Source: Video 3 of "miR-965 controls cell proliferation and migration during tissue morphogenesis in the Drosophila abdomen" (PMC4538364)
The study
The authors delete the microRNA gene miR-965 in Drosophila and film living pupae to test what it does in abdominal histoblasts, the small diploid cells that give rise to the adult abdominal epidermis and replace the large polyploid larval epidermal cells.

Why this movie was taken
It is one of the movies of the early division phase (about the first 8 h of pupal life) in the mutant; control and rescued animals were filmed for comparison. The pupa carries the miR-965 deletion KO2 recombined with esg-GAL4>UAS-nuclear GFP; the other chromosome is probably the second deletion, KO1, as in the companion mutant movie, but this caption does not say so. Green is nuclear GFP driven in histoblasts. Labels in the first frame mark the anterior dorsal histoblast nest (ADHN, upper), the posterior dorsal histoblast nest (PDHN, lower), and anterior (A, top) and posterior (P, bottom). Animals were collected at 0 h after puparium formation (white prepupa). No clock is printed and the frame interval is not given. 19 frames. Scale bar 50 µm.

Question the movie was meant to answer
How do the labelled histoblasts in the two nests behave during the early division phase when miR-965 is missing, and what becomes of individual nuclei?

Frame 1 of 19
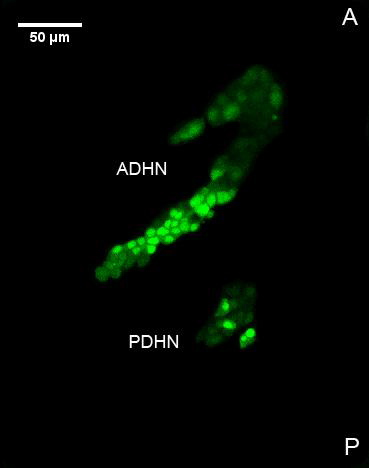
Histoblasts are small diploid cells set aside in the embryo, held in G2 through larval life as nests within a sheet of large polyploid larval epidermal cells. At puparium formation, ecdysone normally induces String (Cdc25), which releases them into about three fast, roughly synchronous divisions with little growth, so the cells get smaller while the nest keeps about the same outline. Only later do they spread and displace the larval cells, which are unlabelled here. Deleting miR-965 tests whether this microRNA helps set the timing or number of divisions, or keeps the cells alive.

The anterior nest is a narrow, bent strip, and the smaller posterior nest is still well separated from it, so expansion has not begun. The nests are not uniform. Mid-strip, the anterior nest holds about twenty compact nuclei rich in GFP, some side by side like recent sisters, so division has probably started. Cells at its lower tip are larger, rounded and evenly dim, which fits mitosis, when envelope breakdown releases nuclear GFP into the cytoplasm; weak esg-GAL4 expression or depth could look the same. The posterior nest has a few bright nuclei among faint cells, and the paired bright bodies at its edge could be daughters or a fragmenting nucleus. One frame cannot separate these.

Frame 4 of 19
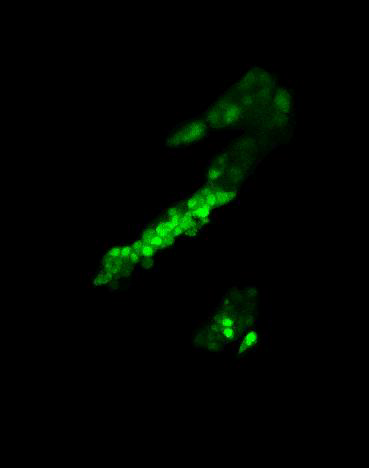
Anterior-nest histoblasts are passing through mitosis, though not all in step. Mid-strip, several compact nuclei give way to rounded cells evenly filled with GFP, as expected when the envelope breaks down and nuclear GFP floods the cytoplasm. At the lower tip most cells stay large and dim, while the outermost one elongates into a narrow, grainy body, perhaps in division; no daughters are resolved there yet. On the mid-strip's posterior flank another cell rounds up and then turns grainy. The nest outline barely changes, so the divisions come without spreading.

The two bright posterior bodies converge to about 8 µm apart, mainly because the upper one moves roughly 13 µm toward the lower, leaving a small fragment behind. They are therefore unlikely to be fresh sisters, which would separate. Dying-cell debris, perhaps carried by a haemocyte, or migrating cells would fit. The pair at the nest edge also becomes one tapered body.

The upper hook is continuous with the strip but shows no division yet. Its end body, about 30 µm long, is a whole spindle-shaped cell with a brighter nucleus inside. Control nests also bend, and their upper end divides late, so the hook probably belongs to the anterior nest.

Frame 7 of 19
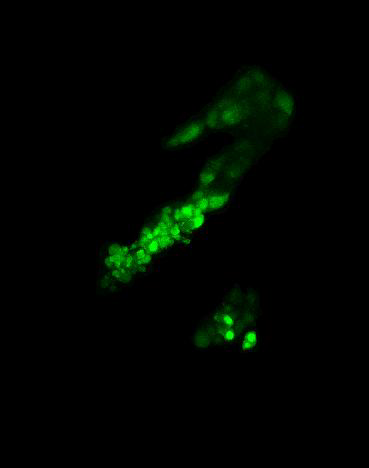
Anterior-nest histoblasts go through another wave of mitosis. At the lower end, distinct nuclei first give way to large, evenly filled, partly merged bodies, as expected when envelopes break down and nuclear GFP spreads into the cytoplasm. By the current frame these cells resolve into many smaller, separate bodies, probably daughter nuclei reimporting GFP. Mid-strip cells entered this state earlier and only partly resolve now, so neighbours are loosely synchronised. The strip does not widen appreciably, consistent with cleavage without growth.

Not every small body need be a daughter. Along the posterior flank of the mid-strip, the grainy cell breaks into several unequal dots that detach and then become fewer. This looks more like apoptotic fragmentation and clearance than division, though no death marker confirms it.

In the posterior nest, the tapered edge body resolves into two lobes, by division, fragmentation or two overlapping cells. The central bright pair draws modestly apart, to about 10 µm, so their earlier convergence was not lasting. The upper hook keeps its distinct, larger nuclei, as expected of nest cells that have not yet divided.

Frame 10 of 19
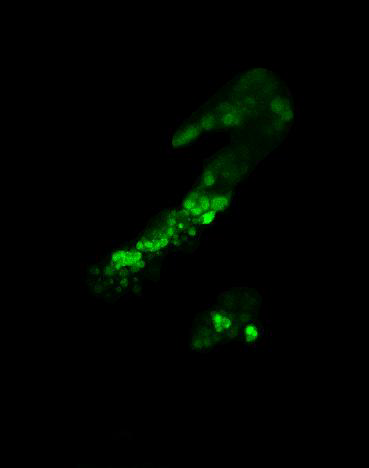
Anterior-nest histoblasts now seem to be dying as well as dividing. At the lower tip, crowded nuclei break up stepwise into dim, scattered bodies of unequal size, some with hollow centres, rather than settling as matched pairs. The mid-strip's posterior flank then does the same, and its bright core thins. Apoptotic fragmentation, perhaps with engulfment by haemocytes or neighbours, explains this best, so my earlier reading of the lower-end bodies as mostly daughters was probably too generous. Dilution of GFP by division or cells leaving focus could add to the dimming, but not easily to the unequal sizes.

Loss is not uniform: a bright clump remains just above the tip, and large, rounded nuclei persist at the strip's upper end. In the posterior nest, a large dim cell gives way to several smaller ones, consistent with division. The central bright pair meets again and becomes a lobed cluster, and the edge body stays lobed, which suits debris or phagocytosed material better than separating sisters. Control and rescue nests divide without such breakup, but so does the companion mutant, so losing miR-965 alone may not explain it.

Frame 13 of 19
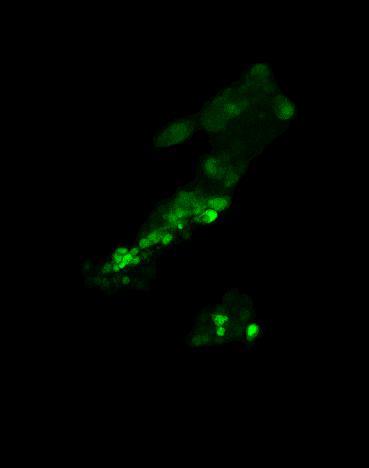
Division and loss continue side by side in the anterior nest, sorted by position. Just above the lower tip, the bright clump resolves into about ten small, similar-sized nuclei, as expected if cells have divided and daughters have reimported GFP. At the upper end, distinct nuclei blur into evenly filled cells, which fits envelope breakdown in a later-dividing group, though defocus could contribute. At the tip and along the mid-strip's posterior flank, the scattered bodies keep fading and thinning out, which supports clearance of dying cells. The nest has not expanded.

In the posterior nest, the central cluster stretches into two irregular parts briefly joined by a thin bridge, then contracts into an angular body and a round one. The lobed edge body becomes a single compact mass. Neither settles into matched sisters, so macrophage-like haemocytes carrying GFP debris remain plausible, but unproven.

The hook now joins in. The nucleus beside its end cell disappears into a rounded, evenly filled body about 20 µm across, and the end cell broadens and fills more evenly. Both fit late entry into mitosis, as expected of histoblasts that have waited longer to divide.

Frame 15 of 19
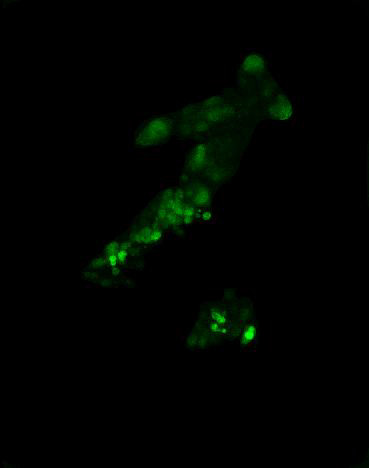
A late-dividing group of anterior histoblasts appears to complete mitosis while a cell beside it seems to die. At the upper end of the nest, the evenly filled cells first turn granular, then resolve into roughly fifteen small, similar nuclei, as expected when envelopes re-form and daughters reimport GFP. This makes defocus a weaker explanation for their earlier blur. In the hook, the filled body likewise resolves into several small nuclei, so its cells divide too.

On the adjoining posterior flank, one bright body rounds up at the nest edge, then shrinks abruptly to a remnant about 6 µm across and less than half as bright, beside several specks. Condensation followed by fragmentation fits apoptosis better than division, since no matched sisters appear, though a death marker would be needed to prove it.

The clump above the lower tip, which I read as about ten fresh daughters, now has only a few bright nuclei among dimmer bodies. Some may be dying or dividing again. In the posterior nest, the central cluster rearranges into unequal pieces and the edge body becomes lobed again, still resembling debris or phagocytosed material more than sisters.

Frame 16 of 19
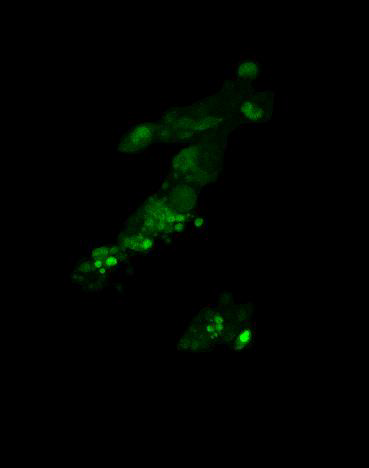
A large cell at the upper end of the anterior nest appears to enter mitosis. It goes from a compact nucleus in a dim halo to a sharply bounded, evenly filled sphere about 21 µm across, as expected when the envelope breaks down and nuclear GFP floods a rounded cell. Its size suggests it has not yet gone through the reductive divisions that its small neighbours probably have.

Those neighbours, which I said had completed mitosis, merge again into a granular mass. Another quick division is possible, but the nest also shifts about 10 µm, probably by muscle contraction or pupal movement, so I dismissed defocus too readily. At the hook's outer bend, two rounded GFP-positive bodies are left on a thinning, faint bridge as the rest of the hook draws away.

Along the posterior flank, the detached remnant persists as a smooth, round body while most specks beside it vanish, consistent with clearance of a dying cell. Near the lower tip, the bright clump now contains rounded bodies of unequal size, favouring fragmentation over division. The posterior nest's central cluster likewise breaks into smaller round pieces, probably debris, while its edge body stays bright.

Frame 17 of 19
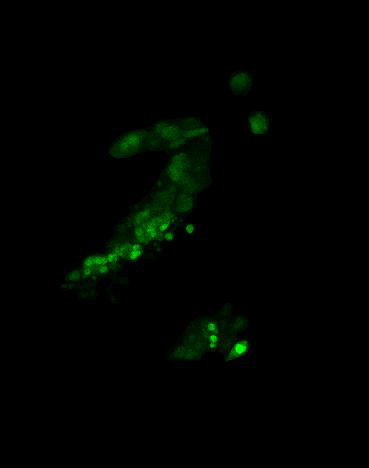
Some anterior histoblasts near the lower tip seem to have left mitosis. The evenly filled, dim cells there give way to a row of brighter, grainy bodies of fairly similar size, as expected when envelopes re-form and daughters reimport GFP. The unequal bright spheres beside them dim or disappear, so clearance of dying cells probably continues too, but my fragmentation reading no longer covers the whole clump.

At the upper end, the large sphere is replaced by two adjoining rounded bodies of similar brightness, each roughly 15 µm across. They lie on either side of where the sphere would be after the nest's shift, so it has probably divided, although without a membrane marker they are not proven sisters. The neighbouring granular mass partly separates again into nuclei.

The hook loses its visible link to the two bodies at its outer bend, which now stand alone; they may have detached, or a thin connection may be too faint to see. The remnant off the posterior flank persists, and a second small body now stands clear of the nest, suggesting expelled debris. The posterior nest's central pieces form an unequal file, while the edge body becomes a tapered cell with a bright core, either a nucleus or engulfed material.

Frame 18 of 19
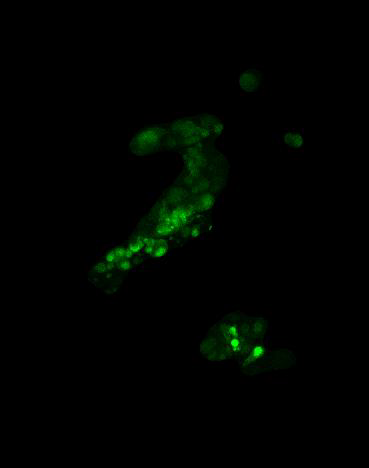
Anterior histoblasts near the lower tip now look like two populations. Some of the grainy row separates into rounded, distinct nuclei, which supports daughters rebuilding their envelopes. Others vary in size, and beside them a larger rounded body holds bright lumps off-centre, as expected of a fragmenting cell or one that has engulfed debris. The tip itself is now a faint pocket with only a few specks, consistent with cell loss there.

At the upper end, one of the two bodies left by the sphere condenses into a bright nucleus about 11 µm long, while the other stays paler. Nuclear reimport after division still fits, but unequal brightness leaves their sisterhood uncertain. Small nuclei or grains also appear along the hook and its stalk. One of the two bodies off the posterior flank persists while the other is reduced to a sliver, by clearance or loss of focus. The posterior nest's central pieces remain unequal, beside larger, dim cells.

Both nests shift together by about 15 µm, probably from pupal movement, and faint outlines sharpen, so some change is focus. One of the isolated bodies moves about 20 µm relative to the hook and becomes two-lobed, perhaps a mobile or dividing cell; the other does not follow it.

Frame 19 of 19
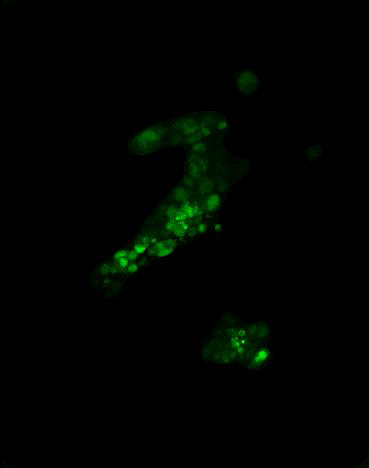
Histoblast fragmentation seems to go further in the posterior nest: the bright central sphere and its neighbour give way to a cluster of small, unequal specks and one hollow, ring-like body. Breakup of a dying cell, or of debris inside a phagocyte, fits this better than mitosis, which should leave two matched nuclei. The edge body loses its taper and becomes a compact, lobed oval.

In the anterior nest, a few rounded nuclei near the lower tip stay distinct, consistent with surviving daughters, while the faint tip does not refill. The larger body with off-centre lumps becomes spindle-shaped and more evenly filled, so engulfment or a changing cell now fits better than simple fragmentation. At the upper end, the bright compact nucleus and its paler round neighbour both persist, as a divided pair might. The flank sliver is a round body again, so focus probably hid it. The isolated body moves about 17 µm farther and dims without splitting. A mobile cell would fit, since haemocytes become motile in prepupae (PMC3252279), but its identity is unmarked.

The nests end still separate, with division and apparent loss coexisting. Control and rescue nests fill with small, even nuclei without such breakup, but the companion mutant does too, so this animal alone does not settle miR-965's role.

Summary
Histoblasts leave their larval G2 arrest at puparium formation and normally divide about three times, fast and with little growth (PMC2672598), before replacing larval epidermis. In this mutant pupa, anterior cells divide but do not build a uniform nest. Compact nuclei alternate with evenly filled cells and then smaller nuclei in frames 1–7, again at the upper end and in the hook by frames 13–15, and locally in frames 16–18, consistent with nuclear GFP being released at envelope breakdown and reimported by daughters. The groups are only loosely in step. From about frame 5, unequal dots appear along the posterior flank, and by frame 10 the lower tip breaks into fading bodies and does not refill, which suggests death and clearance. In the posterior nest, bright bodies repeatedly rearrange and end as small, unequal pieces by frame 19. The nests stay separate, so larval cells are not yet replaced. Reporter dimming, probably part dilution or bleaching, and tissue shifts limit tracing. With no clock, frame numbers are the only times.

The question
This movie answers the question partly. Anterior histoblasts probably divide in local waves, while others apparently fragment or disappear (frames 5–10, 15, 19). Some rounded nuclei survive near the lower tip. Posterior histoblasts show one probable division by frame 10; most of that nest's bright pieces resemble debris more than sisters. The number of separate GFP bodies in the anterior strip does not rise overall, whereas the same automated count roughly doubles or more over 9 h in the control; bodies here include fragments, so this is not a cell count. Control and rescue nests end as small, even nuclei with no comparable breakup. The companion mutant also reaches many even nuclei without it. Loose synchrony therefore fits both mutant movies, but extensive fragmentation is seen in this animal only, and could reflect variable severity or damage. Individual fates are not secure: frames are too far apart to follow nuclei, focus shifts, and no chromatin, membrane or death marker is present.

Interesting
1. Apparent loss clusters at the anterior nest's lower tip and posterior flank (frames 5–15). In the study's String-overexpression movie, anterior cells likewise break into dim, unequal bodies and the nest thins. Excess String, forcing cells into mitosis too early, could therefore explain both. Confidence is moderate to low. Test with a live caspase sensor plus histone-RFP in mutants with and without reduced string, and p35 rescue, alongside controls.

2. Bright posterior bodies meet, part and change shape without settling as sisters, and one is ring-like in frame 19. Haemocytes, which become motile in prepupae (PMC3252279), or neighbouring epidermal cells may be engulfing GFP-rich corpses. Confidence is low. Test with a haemocyte reporter, a membrane marker and an acidification dye, or by depleting haemocytes.

3. Two rounded bodies, about 15–18 µm across, bulge from the hook's outer bend in frame 15 and stand alone by frame 17. One then travels about 20 µm per frame relative to the hook and dims, while the other stays put. They may be rounded nest cells, larval cells expressing esg-GAL4, or haemocytes; movement could hide connections. Confidence is low. Test with deeper z-stacks, DNA-content measurement and larval and haemocyte markers.

